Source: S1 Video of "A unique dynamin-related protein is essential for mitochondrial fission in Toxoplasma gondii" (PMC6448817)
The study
The authors examine candidate components of a mitochondrial division machinery in T. gondii tachyzoites, a parasite with a single mitochondrion that is usually lasso-shaped inside host cells. One candidate is the dynamin-related protein TgDrpC, which they localise, deplete and replace with mutant forms.

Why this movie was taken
It is part of the localisation work, to follow TgDrpC in live parasites during late division (endodyogeny). It shows tachyzoites, grown in human foreskin fibroblasts (host cells not labelled), with no depletion or mutant form. TgDrpC is tagged with YFP at its own gene (green); the outer mitochondrial membrane marker TGME49_215430 is fused to tdTomato (red). The vacuole followed holds two parasites that have just completed cytokinesis and whose mitochondria are still connected at the start. Single merged two-colour panel; DeltaVision widefield microscope, 37°C, 5% CO2. No clock or scale bar is printed, and frame interval and pixel size are not stated.

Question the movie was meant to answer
Where is TgDrpC relative to the mitochondria late in division, and how do its signal and the mitochondria behave over time?

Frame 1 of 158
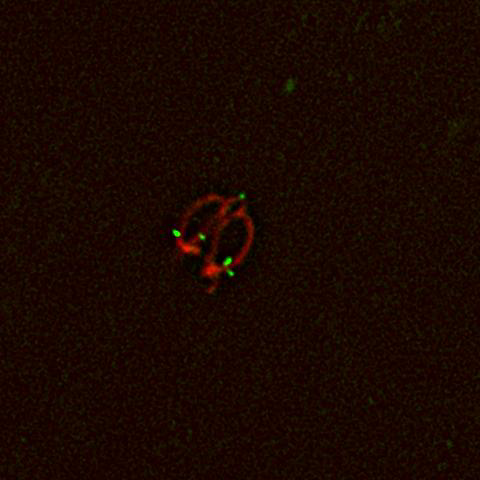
Each of these two newly separated tachyzoites holds a single mitochondrion, and late endodyogeny has left the two organelles to be parted. In Toxoplasma, daughters form inside the mother, and from other work the mitochondrion enters them late, after most other organelles; branches grow into both buds, so a connection must then be cut, typically near the basal ends where the siblings meet. Dynamin-related proteins generally assemble on membranes and use GTP hydrolysis to constrict them. The movie asks whether endogenous TgDrpC-YFP sits where such a cut would be needed, and whether it stays there as the mitochondria come apart.

At the start, the outer-membrane marker outlines two neighbouring loops, each close to the lasso form, with thin strands converging at one end of the pair. That end is probably basal and probably carries the remaining connection, though overlapping tubules in widefield could look similar. TgDrpC is concentrated in a few discrete puncta rather than coating the mitochondria: a weaker one lies at the tip of the converging strands, and brighter ones sit beside the thicker, opposite ends of both loops. The protein is therefore near mitochondria at several places, but proximity alone does not show that any punctum is constricting membrane.

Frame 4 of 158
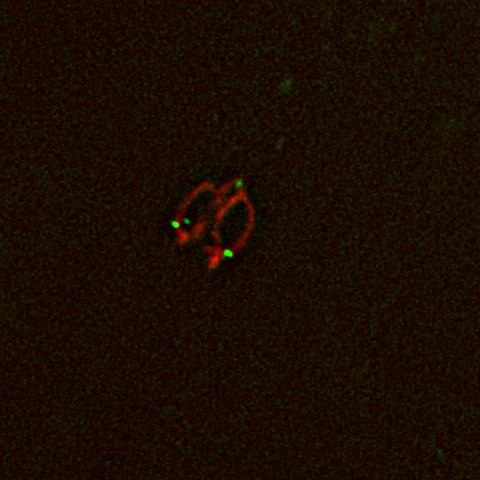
The two mitochondria are still joined, and TgDrpC is holding its place on the bridge while its other puncta move. The connection now reads more clearly: a thin strand rises from one loop to the basal punctum and descends from it into the neighbouring loop, so this TgDrpC sits at the crest of the link rather than merely near it. That persistence fits an assembly anchored at the prospective fission site, although no narrowing or cut can be seen yet.

The puncta at the opposite ends are more mobile. In one parasite two spots shift around each other and end as a single bright spot, which could be fusion or simply overlap in depth; in the other, the inner spot drifts toward the brighter outer one. Such mobility suggests assemblies that are loosely tethered, or not engaged in constriction. The loops keep their overall form, and the faint gap near the top of one is probably a focus change rather than a break.

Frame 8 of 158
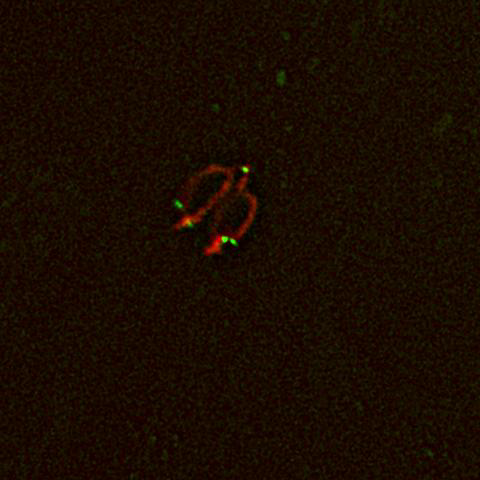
TgDrpC stays on the bridge between the sister mitochondria as the bridge shifts, so the punctum behaves as part of the link rather than as a passing neighbour. It remains at the crest and now overlaps the outer-membrane marker closely. Its brightness dips and recovers along the way, so this is not evidence of new recruitment. One strand still runs firmly from the punctum into one loop, while the strand to the sister has become faint beside it. That could be early thinning, but a tilt out of focus would look the same, so I would not call it a cut.

The other puncta remain mobile. The bright spot I thought might be a fusion separates again into two that stay paired beside the thick end of that mitochondrion, so overlap is the better reading. In the sister parasite, spots rearrange between frames, one appearing briefly clear of the mitochondrion, so this pool is probably not stably bound to it. The gap in that sister's loop has closed, supporting a focus effect.

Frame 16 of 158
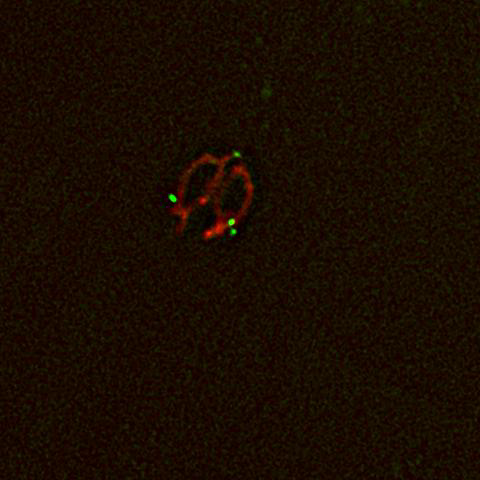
TgDrpC still marks the bridge between the sister mitochondria, now at the crest of a thin arch whose two arms both reappear partway through this interval. The arm that had faded at frame 8 is therefore intact, so that dimming was a focus effect rather than early thinning. At the end, the opposite arm is the one missing: one mitochondrion sends a strand up to the punctum, while its sister's loop ends rounded just below it. A cut on one side of the TgDrpC assembly would look like this, but the arm was clear shortly before and a single view cannot exclude tilt. The punctum is also dimmer here, too briefly to indicate disassembly.

Away from the bridge, TgDrpC behaves differently in the two parasites. In one, a bright spot keeps its place on the thick end while a fainter companion swings around it; in the other, the outer spot persists but the inner one shifts and is finally lost from view. That mitochondrion's thick end flexes and shows a gap, without a spot there to suggest TgDrpC-driven division.

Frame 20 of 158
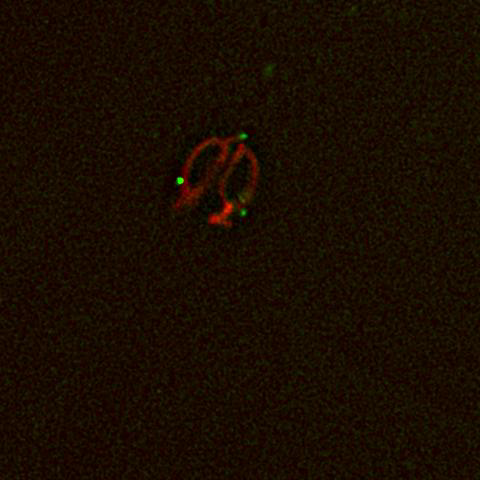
The link to the second mitochondrion survived the gap at frame 16: its arm rises again to the TgDrpC punctum at the next time point, so that gap was not a completed cut. The arm then shortens to a stub just below the punctum and stays separated from it through the end of this interval. TgDrpC remains at the tip of the sister's strand, briefly stretched along it. Fission on one side of the assembly would leave this arrangement, and the gap now lasts longer than the last one, but a thin strand out of focus is still possible; the test is whether the arm returns.

At the opposite ends, one parasite's lone TgDrpC spot persists beside its mitochondrion, whose loop has closed again. In the sister, the bright spot on the thick end abruptly gives way to a faint haze while its companion remains. Such a sudden loss more likely reflects movement out of focus than disassembly. The thick end there also changes shape and parts visibly from one limb of the loop, but a single view cannot establish a break.

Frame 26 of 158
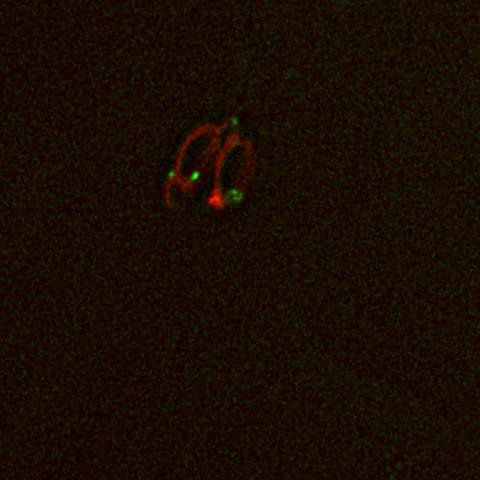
The bridge between the sister mitochondria had not been severed at frame 20: the missing arm rises to the TgDrpC punctum again in the next two time points, re-forming the arch. It then retracts or tilts from view, and the second loop ends in a point just below the punctum through the end of this interval. This gap is the longest so far, but the arm has returned before, so fission remains unproven. TgDrpC stays beside the first mitochondrion's strand, compact and bright as the gap reappears, then dimmer, without a lasting trend.

At the thick ends, TgDrpC alternates between sharp spots and ring-like haze. The second parasite's lost bright spot returns, supporting movement in depth over disassembly. In the first, the lone bright spot fades and an inner one later appears, so that pool is still mobile. Both thick ends keep remodelling; the first mitochondrion now extends a thin tail past its outer TgDrpC spot, with no visible cut there.

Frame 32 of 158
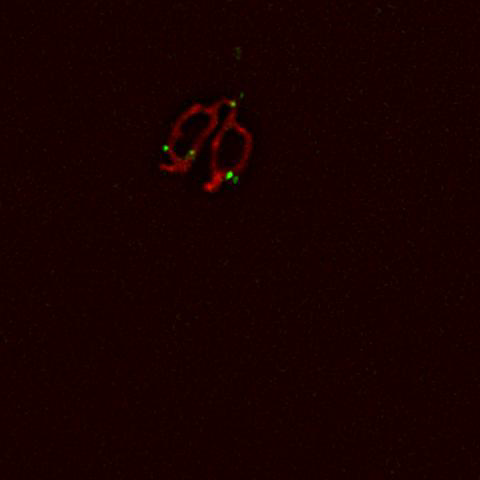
The sister mitochondria are still joined, with TgDrpC at the crest of their bridge, so the long gap noted at frame 26 was not fission either. The second mitochondrion's arm returns to the punctum and stays there, while the first one's strand fades for a few time points; by the end both arms meet at TgDrpC, which overlaps the outer-membrane marker. The second mitochondrion's inner limb meanwhile shrinks to an isolated dot and then returns whole. Such reversible losses on different limbs fit tilting of the pair through the focal plane better than repeated cutting and refusion.

At the thick ends, TgDrpC's ring-like haze in the second parasite sharpens into a bright spot on the mitochondrion, later with a companion beside it. In the first, the inner spot crosses to the sister-facing side and stands clear of the membrane at 29, lies on the inner limb at 30 and 31, then dims as the outer one brightens. That excursion fits a loosely tethered assembly. The tubules remain continuous past these spots, so contact with TgDrpC alone is evidently not enough to divide them over this interval.

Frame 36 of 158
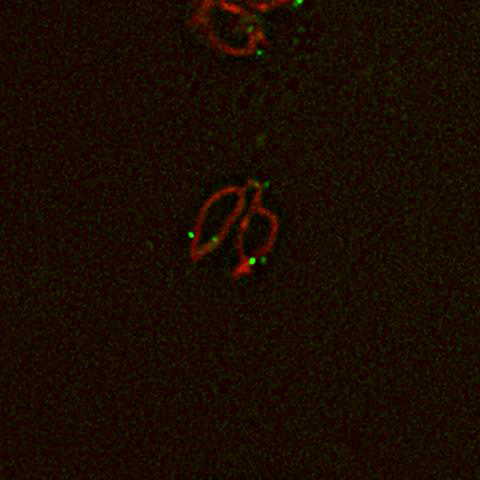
The sister mitochondria are still joined, and TgDrpC stays at the crest of the bridge throughout, briefly elongated along it. By the end the crest signal is weak relative to the thick-end puncta, while a separate TgDrpC spot lies just outside the arch. Some of the assembly may have shifted off the membrane, but a similar spot was already there at frame 32, and one time point cannot show disassembly.

The second mitochondrion's inner limb again dwindles to a dot and returns, while its TgDrpC companion spot vanishes and reappears. In the first parasite, the inner and outer spots trade brightness over the same time points. These linked changes strengthen the focus explanation. That mitochondrion's broad, sideways foot narrows to a tail and then a pointed loop end, probably remodelling combined with tilt, and no piece is released.

The pair's jump across the field is repositioning, since a neighbouring vacuole enters view, also with TgDrpC puncta beside looped mitochondria.

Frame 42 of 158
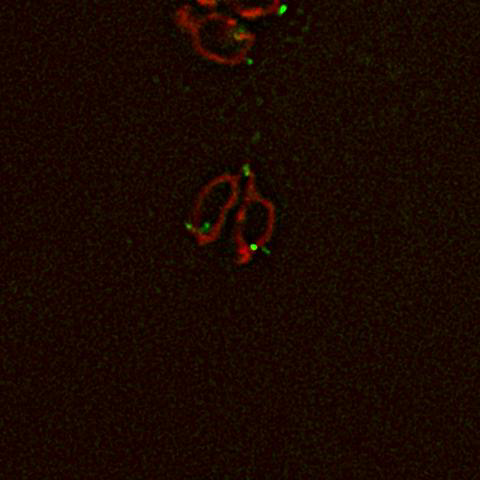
TgDrpC remains concentrated at the bridge, and its assembly is regrouping there rather than dispersing. The crest signal recovers straight after frame 36, and the outlying spot draws in until one compact punctum sits within the arch. It then splits and re-forms, ending as an elongated or double spot at the tip of the second mitochondrion's strand. That argues against my suggestion that TgDrpC was leaving the membrane; two small assemblies on one link, viewed from changing angles, would explain it better.

The first mitochondrion's arm is now the one missing, its loop ending rounded below the punctum. Earlier gaps on either side closed again, so this is not yet evidence of fission.

The second mitochondrion briefly carries a thin tubule across its loop at 41, gone by 42; a limb or tail folded across is likelier than a new branch, and no TgDrpC spot marks it. In the first parasite, the inner TgDrpC spot brightens, shifts toward the outer one and then blurs, while the tail beyond it lengthens and shortens repeatedly. The second keeps a steady bright spot at its thick end, with a rod-like companion. Neither thick end visibly sheds a fragment.

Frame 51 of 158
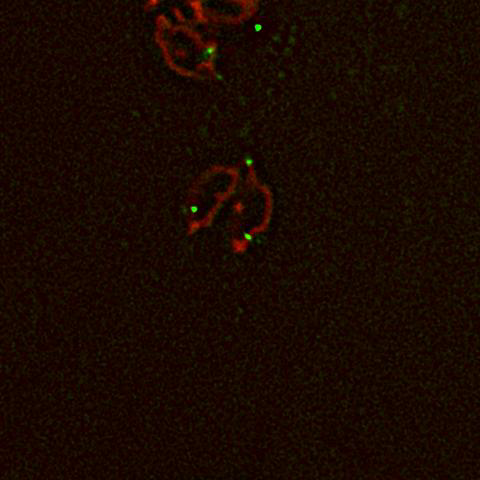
The sister mitochondria remain connected, and TgDrpC stays on their bridge. The arm missing at frame 42 returned, so that gap was not fission: the arch is clear at frames 45 and 47, drops out on the first mitochondrion's side at 48, and is back at 49. It is missing again now, leaving a compact, bright TgDrpC punctum above the second mitochondrion's strand. Along the way the crest signal also changed from a double spot to a single one, then to haze and back, without steady accumulation or loss.

The first parasite's inner TgDrpC spot is the most mobile. It travels down to the mitochondrion's tail, appears clear of the membrane on the side facing the sister, and returns beside the outer spot, all in a few time points. That roaming suggests a loosely tethered pool, unlike the bridge assembly. The second parasite's bright spot keeps its place at the thick end. Its mitochondrion's inner limb shrinks to a dot again, and the first loop's outer limb fades; similar losses reversed earlier, so neither shows a break.

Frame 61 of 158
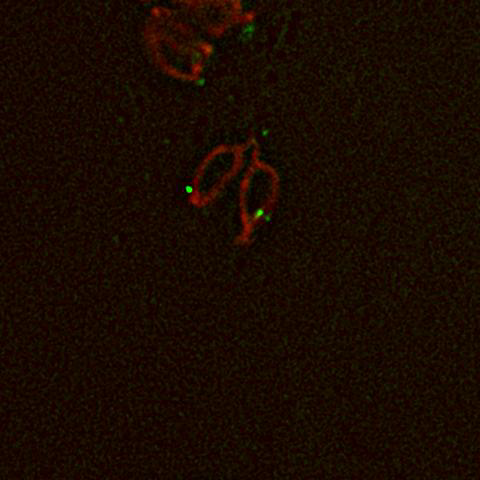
The sister mitochondria are still joined, and TgDrpC at their bridge now resolves into two signals. The first mitochondrion's arm returns, so the gap at frame 51 was again not fission; by the end both arms meet at a pointed crest. A single punctum sits on the strand's tip at frame 53. At 55 and 56 one signal stays on the crest while a brighter punctum lies just beyond it, and at 58 the outer punctum has moved to the side with a faint signal left on the crest. By 60 and 61 it stands clear of the membrane marker and the crest carries little TgDrpC. I previously contrasted a firmly held bridge assembly with a roaming thick-end pool; that now looks too strong. A weak membrane-bound assembly beside one that is free of the bridge, or bound to another basal structure, would fit.

The first parasite's two thick-end spots converge: the inner one moves up beside the faint outer one by 57 and 58, and a single bright spot remains from 59. They may have merged, or one may lie behind the other. The second mitochondrion's inner limb returns whole, so its dot was not a fragment, and a tubule crosses its loop at 60 only. Both thick ends reshape their tails without visibly shedding a piece.

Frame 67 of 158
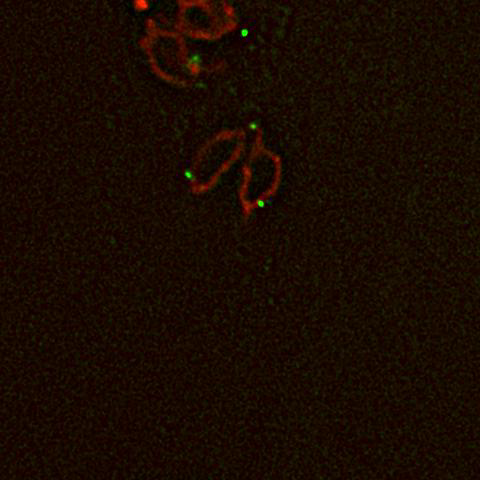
The sister mitochondria stay joined through most of this interval, and TgDrpC stays beside and on their bridge as two signals. At frame 62 a faint TgDrpC signal sits on the crest with the separate punctum beside it. The punctum then meets the arch where it turns down into the second mitochondrion, and the pair of signals shows again at 64 and 65. This strengthens the picture of two small assemblies near the link. At 64 the first mitochondrion's arm is drawn into a long, straight strand, so the bridge is probably flexible and sometimes under tension. The arch is still continuous at 66, but that arm is now missing, leaving a brighter, compact TgDrpC spot near the tip of the second mitochondrion's strand. Similar gaps have closed before, so fission is not shown.

At the thick ends, the first parasite's single TgDrpC spot stays bright, and the second's blurs at 63 and is sharp again by 65, while the membrane remodels around them: the first mitochondrion extends a tail and withdraws it, and the second's foot rounds up and then points again. Neither sheds a fragment.

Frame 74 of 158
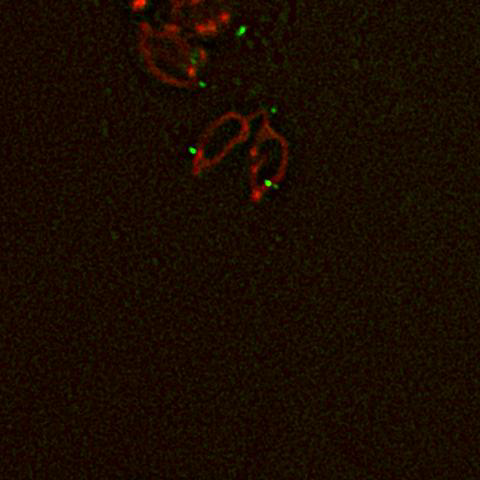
The sister mitochondria are still joined, so the gap at frame 67 was not fission. The first mitochondrion's arm is back by frame 69, dims at 72, and ends meeting its sister's strand at a pointed crest. TgDrpC remains at this site but touches the bridge only intermittently: the punctum overlaps the crest at 68, lies just outside it at 69 and 71, returns at 73, and ends dimmer and clear of the membrane marker. Each time it separates toward the same side, away from the loops, which hints at a tether to something nearby, possibly the basal end of the parasite, as well as to the mitochondrion. A TgDrpC assembly waiting beside the link would fit, but no constriction is visible.

At the thick ends, TgDrpC stays bright in both parasites, and the second's faint companion, lost from view at 69 and 70, is back from frame 71. The second mitochondrion's tail lengthens, bends and shortens to a compact foot while its inner limb turns beaded; neither change releases a fragment.

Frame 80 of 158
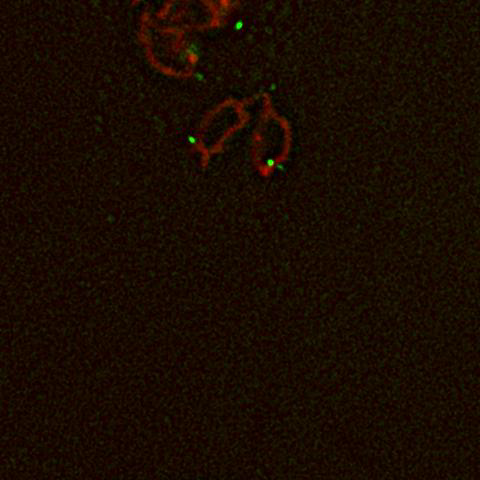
The sister mitochondria remain joined, and TgDrpC occupies their bridge region as two signals: a faint one on the crest and a brighter punctum just outside it. Both are visible from frame 75 to 78; at 79 the outer punctum touches the second mitochondrion's strand, then stands clear again at 80. This weakens my frame 74 picture of a single punctum leaving and returning, and favours a weak membrane-associated assembly with a neighbour that is probably tethered to a nearby basal structure. The first mitochondrion's arm is thin and dim at the end but still reaches the crest, so neither constriction nor fission is shown.

At the opposite ends, both mitochondria extend and withdraw tails within a few time points. The second's tail starts beside its bright TgDrpC spot, lengthens at 75 and 76, fades at 77 and is gone by 78 with no fragment visible. The spot persists throughout, so TgDrpC at a tail's base does not by itself mean cutting; tubule dynamics or attachment to other structures could drive these extensions.

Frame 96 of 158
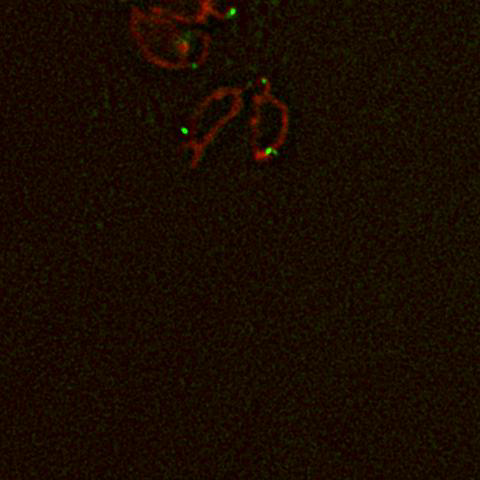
The sister mitochondria are still joined, but their bridge looks thinner, and TgDrpC moves along it. The first mitochondrion's arm is lost in the background at 83, 86 and 88, yet it can be traced across again at 87, 89, 93, 94 and 96, so none of these gaps was a cut. The dimmest stretch of the bridge is typically about 15% as bright as the loops, against about 25% at frames 62 to 74. Stretching or constriction could thin it, though tilt would dim it too. From 83 to 87 TgDrpC lies on the first mitochondrion's side of the crest, away from the sister's strand. At 88 and 89 a second signal stands clear of the bridge. TgDrpC is weakest around 90; from 95 one brighter, compact punctum sits at the tip of the second mitochondrion's strand, with the outer-membrane marker curling part-way round it at 96. That rise could be regrouping, recruitment or better focus.

At the thick ends, the second parasite's bright spot jumps at 89 to the inner limb while its companion stays, and is back at the foot by 93, so this spot is not fixed either. A thin, curved tail passes it at 93 and is soon gone, with no fragment visible. The first mitochondrion's tail is absent at 85, regrows and ends forked, with TgDrpC beside the membrane rather than on it.

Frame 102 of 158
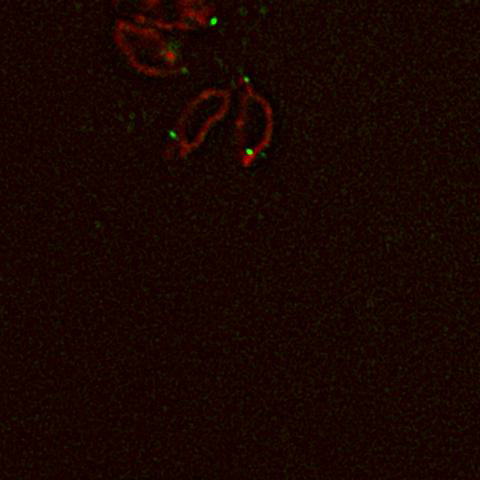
The bridge between the sister mitochondria persists as a thin, dim strand. It can be followed from the first mitochondrion to the crest at every time point from 97 to 101, clearest at 100, where that loop is drawn out to a point. At 102 it is barely detectable and the loop ends rounded. Its dimmest stretch is about 20% as bright as the loops, no weaker than over the preceding interval, so the thinning I suggested at frame 96 is not progressing. TgDrpC stays as one compact punctum of steady brightness at the tip of the second mitochondrion's strand. From 97 to 100 the outer-membrane marker curls part-way round it as a tiny hook. The strand may simply bend over at the crest, or membrane may be wrapped against a TgDrpC assembly; no cut follows, so the hook does not mark fission.

At the thick ends, the second mitochondrion's base appears as two feet flanking its TgDrpC spots at 99, closes at 100, then extends a tail at 101 that has shortened by 102. The first's forked tail is gone at 97, and a faint side branch lies below its TgDrpC spot at 102. These rapid reversals suggest remodelling or tilt; no fragment is clearly released.

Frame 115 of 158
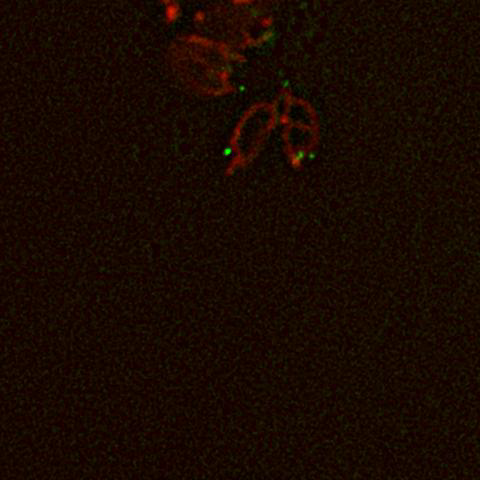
The sister mitochondria are still joined. The first mitochondrion's arm drops out at 103 and 112, but a thin strand reaches toward the crest at most time points between them and again from 113 to 115, where it is as bright relative to the loops as around frame 70. Progressive thinning is therefore not supported. TgDrpC keeps to this site: it shifts to the first mitochondrion's side of the crest at 111 and 112, dims from 109, and ends just beyond the crest, without tightening onto the link.

The second mitochondrion changes most: a tubule crosses its loop from 113 to 115, making two rings. A new branch joining the limbs, or a limb or tail folded across at another depth, could produce this. Its tail, long at 111 and hooked at 112, is gone by 113, and the first mitochondrion's inner limb blurs at the same time, so a folded tail brought into focus is more plausible. No TgDrpC spot marks the crossing. Below it, the bright thick-end spot fades to haze and partly recovers, probably through movement in depth, while the first parasite's spot stays bright beside, rather than on, its mitochondrion.

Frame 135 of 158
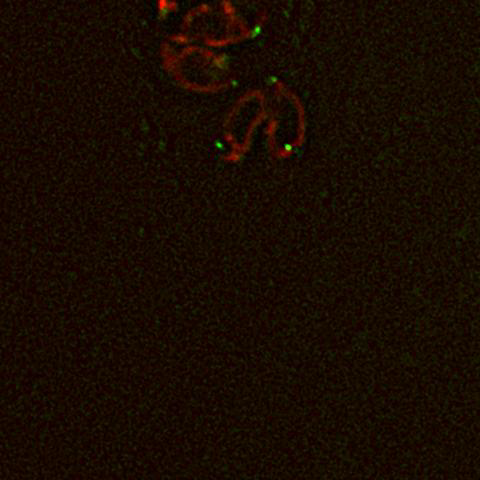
The bridge between the sister mitochondria now fails for the first time over several consecutive time points, though a final cut is unproven. A thin strand still arches from the first mitochondrion to the crest at 116, and more faintly through 119. From 121 to 125 nothing above background crosses the gap. At 126 the first loop's end meets the second's strand below TgDrpC, which could be contact or overlap in depth, and a faint arch returns at 127, 129 and 130. It is gone again from 131 to 133, leaving a short stub beside TgDrpC at 132 and 133. Fission on the first mitochondrion's side would fit, but the reversal shows that the earlier gap did not settle it. TgDrpC recovers brightness at 116 and stays as one punctum at or just beyond the second strand's tip, with no rise at either gap.

The second mitochondrion's crossing tubule is gone by 116 and a tail reappears at 117, so a folded tail looks likelier than a new branch. The first's tail forks, shows at 128 as a small ring apparently apart from the loop, and is a straight tail at 129; a curled tail explains this better than a fragment. TgDrpC sits beside that end throughout, while the second parasite's thick-end spot is mostly hazy from 122 to 131 and sharp from 132.

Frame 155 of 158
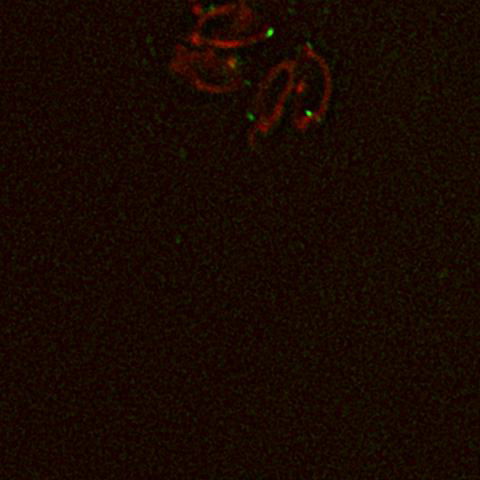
The sister mitochondria are now probably separate, with TgDrpC left on the second one's side. No clear arm runs from the first mitochondrion up to TgDrpC at any time point here, the most sustained loss so far; the last faint arches were at 127 to 130. A cut probably fell on the first mitochondrion's side soon after, but the moment was not captured. Haze remains between the two, and the loops touch or overlap beside the second's inner limb at 151 and 154, so a very thin strand or lower contact could remain undetected. TgDrpC persists as a small punctum at the second strand's tip, fading slightly but not dispersing, so it may outlast fission.

The first mitochondrion remodels from 141 to 143: its loop opens at the basal end and a tubule crosses from the outer to the inner limb, and by 144 the loop is closed again. A fold or tilt explains this reversal better than cutting and refusion, and no TgDrpC spot marks it. The second mitochondrion's inner limb shrinks to a dot and is whole again at 149 to 151, so it is not a fragment. Its thick-end TgDrpC blurs at 142 and 143, sharpens, and blurs again at 149 to 151. The first's spot stays beside the membrane while a curved tail regrows below, again without shedding a piece.

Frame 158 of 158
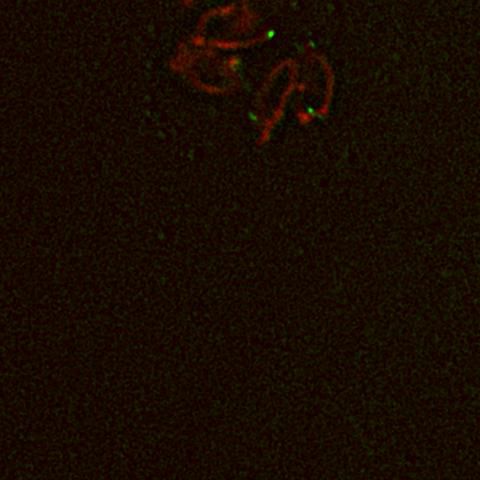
The sister mitochondria end the movie probably separate, with TgDrpC still at the site where they were joined. The first one's loop stays rounded, with no clear arm to the punctum through frame 158. TgDrpC sits just beyond the tip of the second's strand, dim but not dispersing. Persistent association is therefore well supported, whereas constriction by TgDrpC and the moment of the cut were never resolved.

Both thick ends keep remodelling. The first mitochondrion's thin tail shrinks to a faint dot at 156, its limbs meet in a point at 157, and a straight tail extends by 158, with TgDrpC off to its side. The second's foot lengthens downward to 157 and is compact at 158, where TgDrpC lies over a dim junction between foot and outer limb. That could be local narrowing, but it appears at one time point only, and similar gaps have closed. The inner limb's stretch at 157 and return to a dot again fit tilt rather than fragmentation.

